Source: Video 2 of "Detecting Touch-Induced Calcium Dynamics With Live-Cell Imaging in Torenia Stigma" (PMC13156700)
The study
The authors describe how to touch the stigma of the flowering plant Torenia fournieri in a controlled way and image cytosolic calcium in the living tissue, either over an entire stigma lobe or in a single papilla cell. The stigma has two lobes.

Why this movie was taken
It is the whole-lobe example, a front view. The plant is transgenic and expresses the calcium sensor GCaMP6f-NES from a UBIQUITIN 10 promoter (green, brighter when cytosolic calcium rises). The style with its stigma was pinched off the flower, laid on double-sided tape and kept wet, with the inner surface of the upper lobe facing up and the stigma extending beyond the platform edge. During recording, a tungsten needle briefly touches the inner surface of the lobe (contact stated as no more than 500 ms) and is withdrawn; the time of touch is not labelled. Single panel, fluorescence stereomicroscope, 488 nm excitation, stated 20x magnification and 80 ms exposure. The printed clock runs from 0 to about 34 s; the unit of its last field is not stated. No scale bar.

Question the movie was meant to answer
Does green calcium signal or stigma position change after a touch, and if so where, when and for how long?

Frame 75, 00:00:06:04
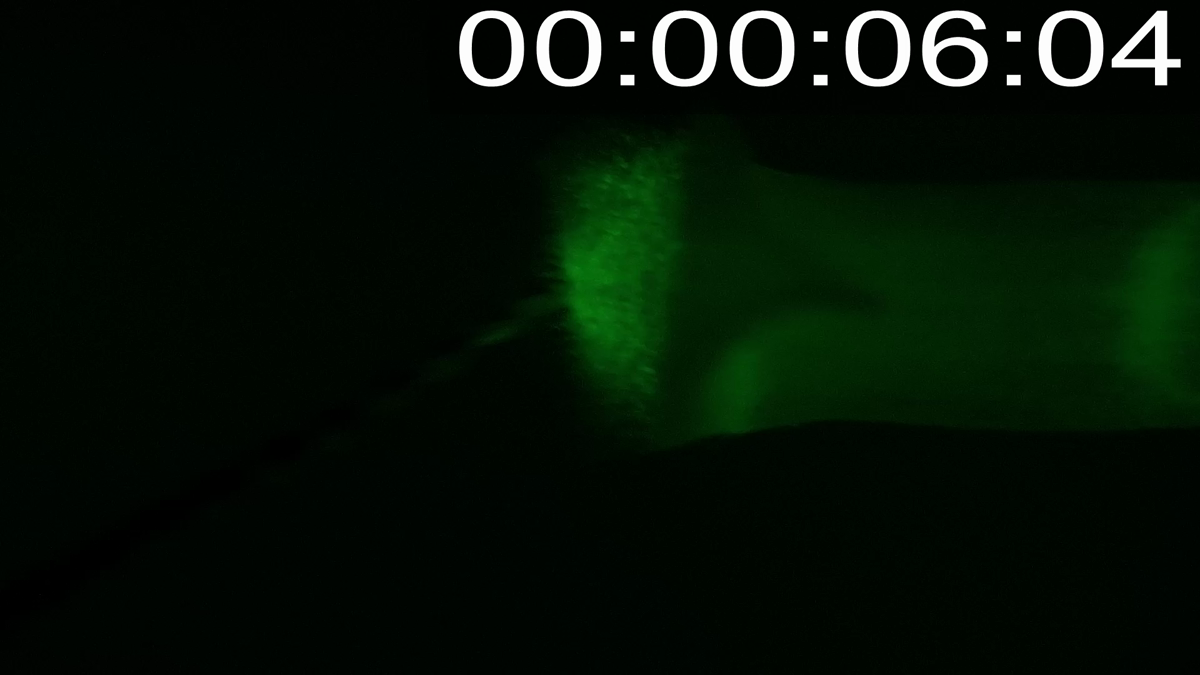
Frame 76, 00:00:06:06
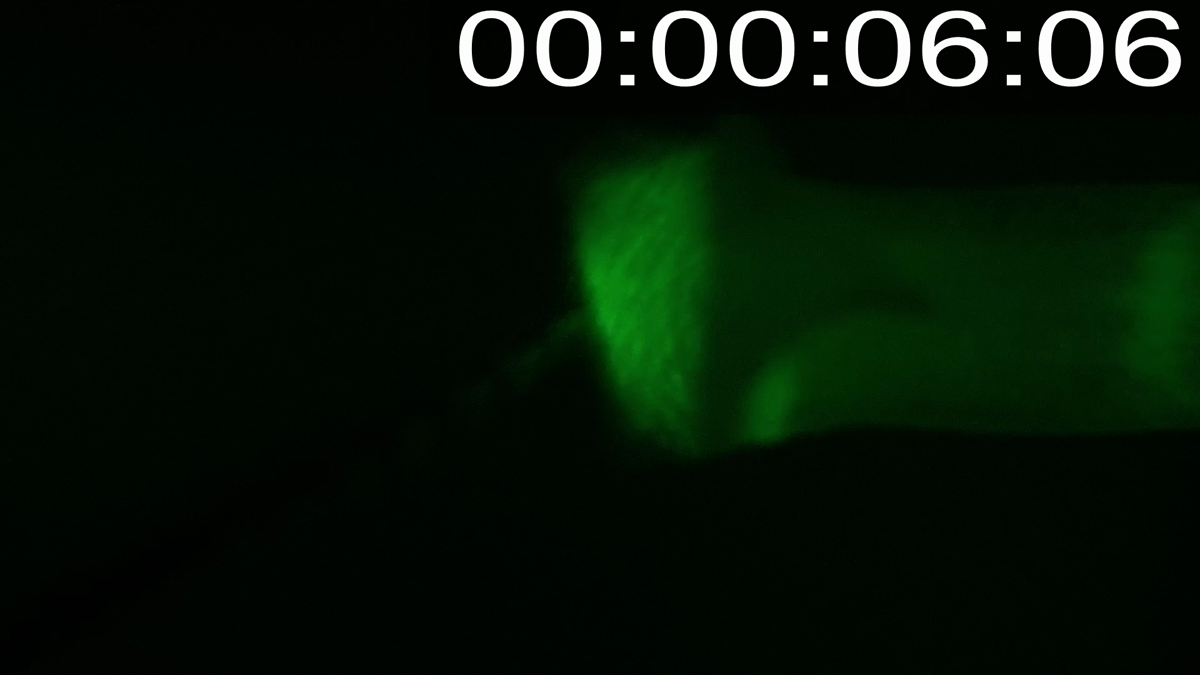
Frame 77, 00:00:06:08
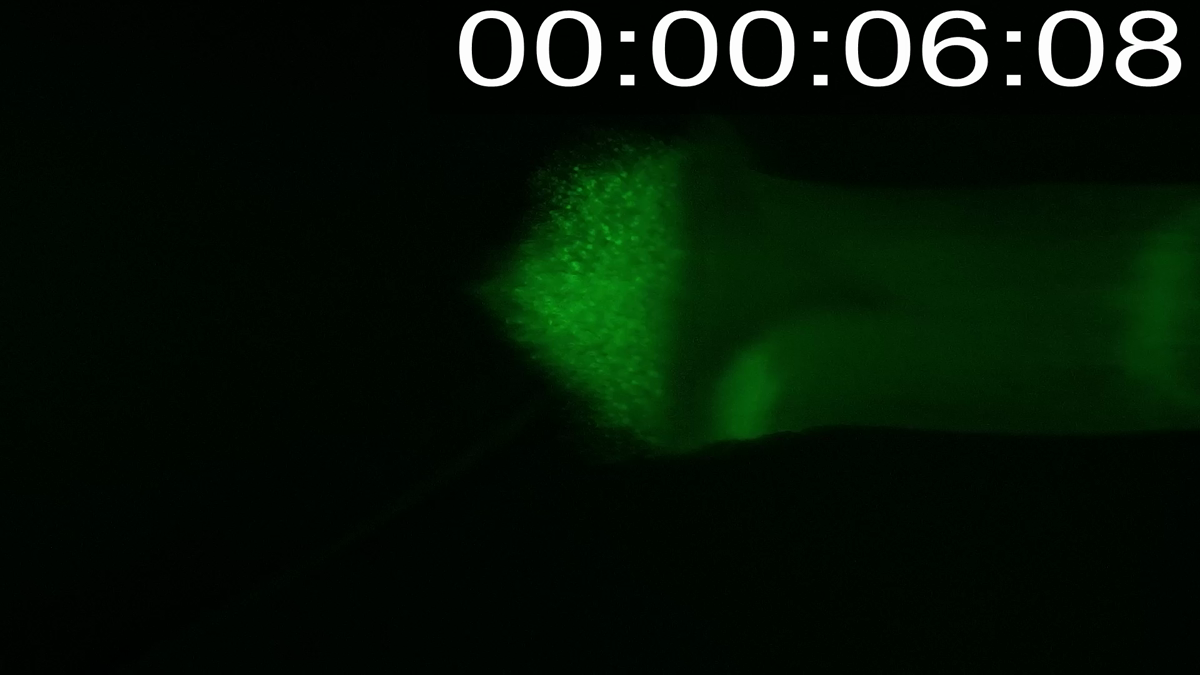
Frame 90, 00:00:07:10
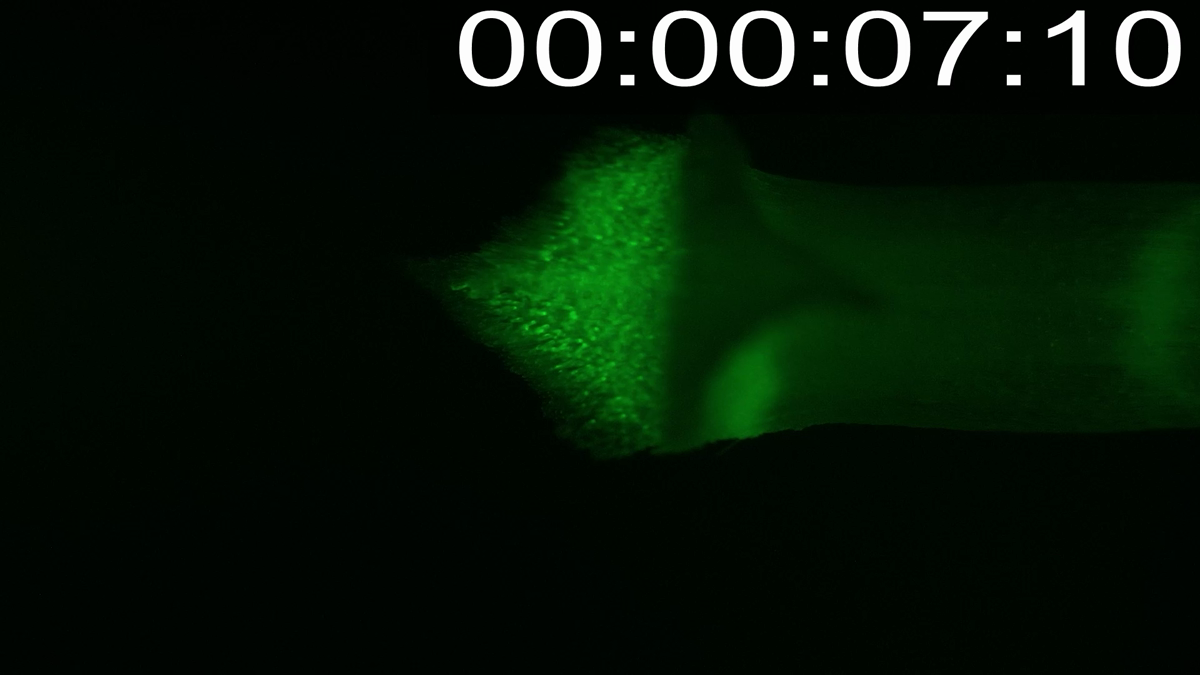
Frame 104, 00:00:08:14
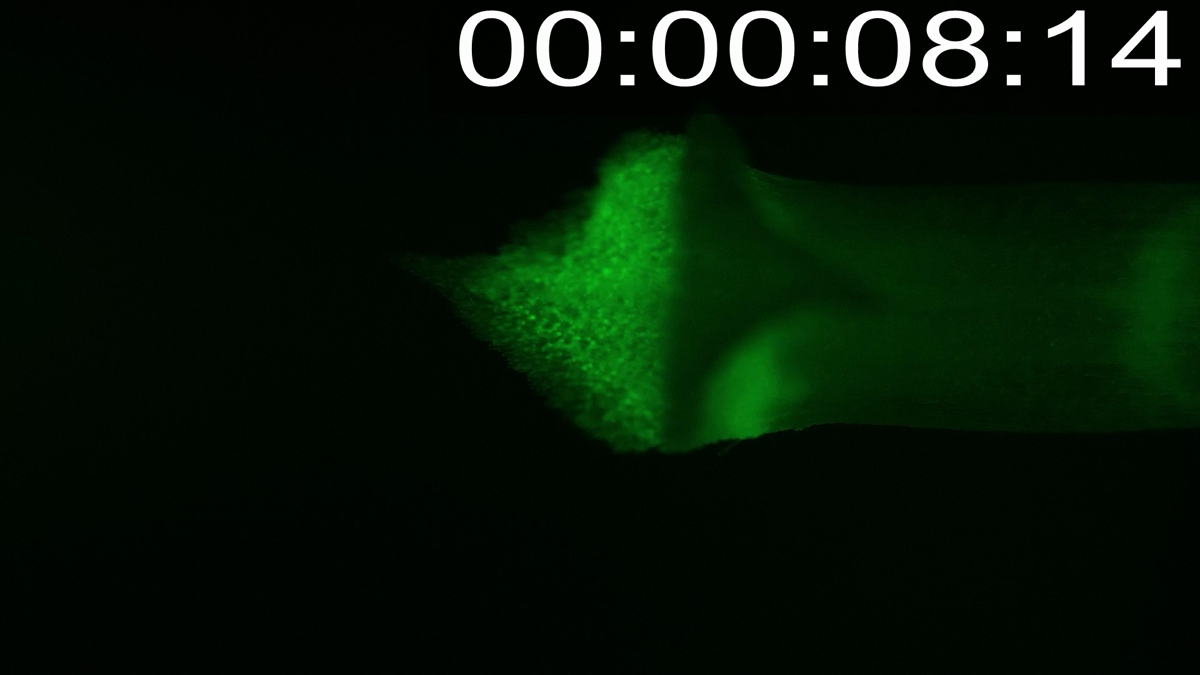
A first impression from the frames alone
Two separated basal zones respond with different onsets but stop at nearly the same level of the style. Seen: the patch on the needle's side brightens within one or two frames of the papilla face, while the opposite shoulder starts about a second later and climbs slowly. Both then extend toward the style and slow at a similar axial level, close to the apex of the dark triangle, and most of the style beyond stays dim. Inference: a shared end point after such different starts suggests an anatomical limit, such as a hinge or motor zone or an end to cell coupling, more than a signal that simply runs out. Known: turgor-driven plant movements use localised motor tissue. The background describes the lobe response but not such zones.

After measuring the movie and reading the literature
Touch calcium signal slows below the stigma
In one Torenia stigma touched once, calcium rose quickly in one flank of the tissue below the lobe and mostly seconds later in the other flank, and both signals had slowed, but not fully stopped, at nearly the same distance down the style when the recording ended.

This rests on one stigma, one touch and two flanks. The tests that would settle the cause (more stigmas, other touch strengths, sections, a longer recording) could not be run.

A touched Torenia stigma closes, and the authors measured calcium only in its papilla-covered lobe. The movie also shows calcium rising below the lobe, on either side of a dark triangle at the top of the style. These zones are real: their outlines hold within 1-2 pixels after frame 81, nothing is saturated, and they peak 7-12 s after the papillae.

The lower, needle-side zone is strong within 0.25 s, across a strip that stays dim. That suggests the bend itself triggers it, which is untested. The upper zone is later, but a clean one-second delay is too simple: part of it may respond at 0.3-0.4 s, most of it at 1.6-4 s.

Both signals then move down the style. The evidence for a limit is that, by four measures, the outer edges of both flanks lie within 2 pixels of each other at 28 s; by half-maximum they began 29 pixels apart at 4 s. In the last 5 s the signal at x865 still rises in both flanks whereas x880 is flat. The late profile is a plateau with a steep edge, unlike a signal that simply fades with distance. Resting fluorescence changes only 6-8% across that edge, which argues against shading.

The evidence against is substantial. The fronts have not stopped: the absolute front still creeps at 0.8-0.9 px/s and the lower half-maximum at about 1.8 px/s. By absolute threshold the flanks were already level at 3-4 s, so their later agreement is partly not independent. A steep edge is already travelling at 12 s, so steepness does not mark a wall. The border is not one level either: a bay in the lower zone stays at x835 from 16 s, about 30 pixels short. I put a tissue limit at about one half and a slowing wave without a limit at about one third. Hinge, motor tissue and loss of cell coupling cannot be told apart.

Figure 3A displays the pattern, apparently from this recording, but the text omits it and the plotted region leaves it out. The parent paper could not be opened. Mimosa shows calcium at a motor base and the flytrap shows limited spread, so the kind of result is familiar. What remains new is small: measured, unequal recruitment of two flanks with a shared slowing zone. Neither other movie tests it.

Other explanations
1. An active wave that is losing strength and slowing, with no tissue limit, and similar in two mirror-image flanks (about 35%). For: the front never stops in view, half-maximum speed is still about 1.8 px/s in the lower flank, the absolute fronts are level from 3-4 s, peaks decline with distance. Against: a saturating fit is best, flanks of unequal strength converge, and x880 stays flat.
2. Optical limit: overlying tissue, focus or illumination (about 10%). For: unsectioned widefield view; the dark triangle shapes the inner borders. Against: no resting-fluorescence step on the flanks at the edge.
3. Glare or movement (about 5%). Against: flanks peak 7-12 s after the papillae with dF/F0 of 2-3, and outlines are static. Glare does explain the style's 2-4 counts.
Separate question, why the lower flank starts first: direct strain from the bend is my preferred reading (about 65%), since it rises within 1-3 frames of the papillae across a dim gap. Untested; a hidden deep path or unequal depth of the flanks is not excluded, and I could not measure the bend's asymmetry.

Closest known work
PMC13156700 (opened): same recording, patches pictured in Figure 3A but not described or measured. Nearest other paper opened: PMC9663552 (passages), Mimosa GCaMP6f, calcium rises at the pulvinus at the leaflet base before it moves; same idea of calcium at a motor base, but a known pulvinus and no shared stopping level. PMC8857258 (passages): Venus flytrap, a touch calcium signal spreads over the trap or stays within the hair under ether; a limited spread, different tissue. PMC5423900 (passages): Mazus bilobed stigma behaviour, no calcium. PMC12238511 (parent Nature Communications paper on Torenia): not readable here and may already describe this. Searches found nothing nearer. Left as new: measured unequal recruitment of two flanks and a shared slowing zone, in one specimen.

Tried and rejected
Registration of the style by image correlation: spoiled by changing brightness, replaced by outline tracking. A 25% relative threshold gave false midline edges beyond x1000 from the style's small diffuse rise, so fixed glare-subtracted thresholds were used. Lobe-edge tracking to test for a lopsided bend jumped between edges and is unused. ROI onsets at frames 74-76 in upper, triangle and style regions are movement and glare. Taking the steep edge as proof of a wall: rejected, because an equally steep edge is already travelling at 12 s.

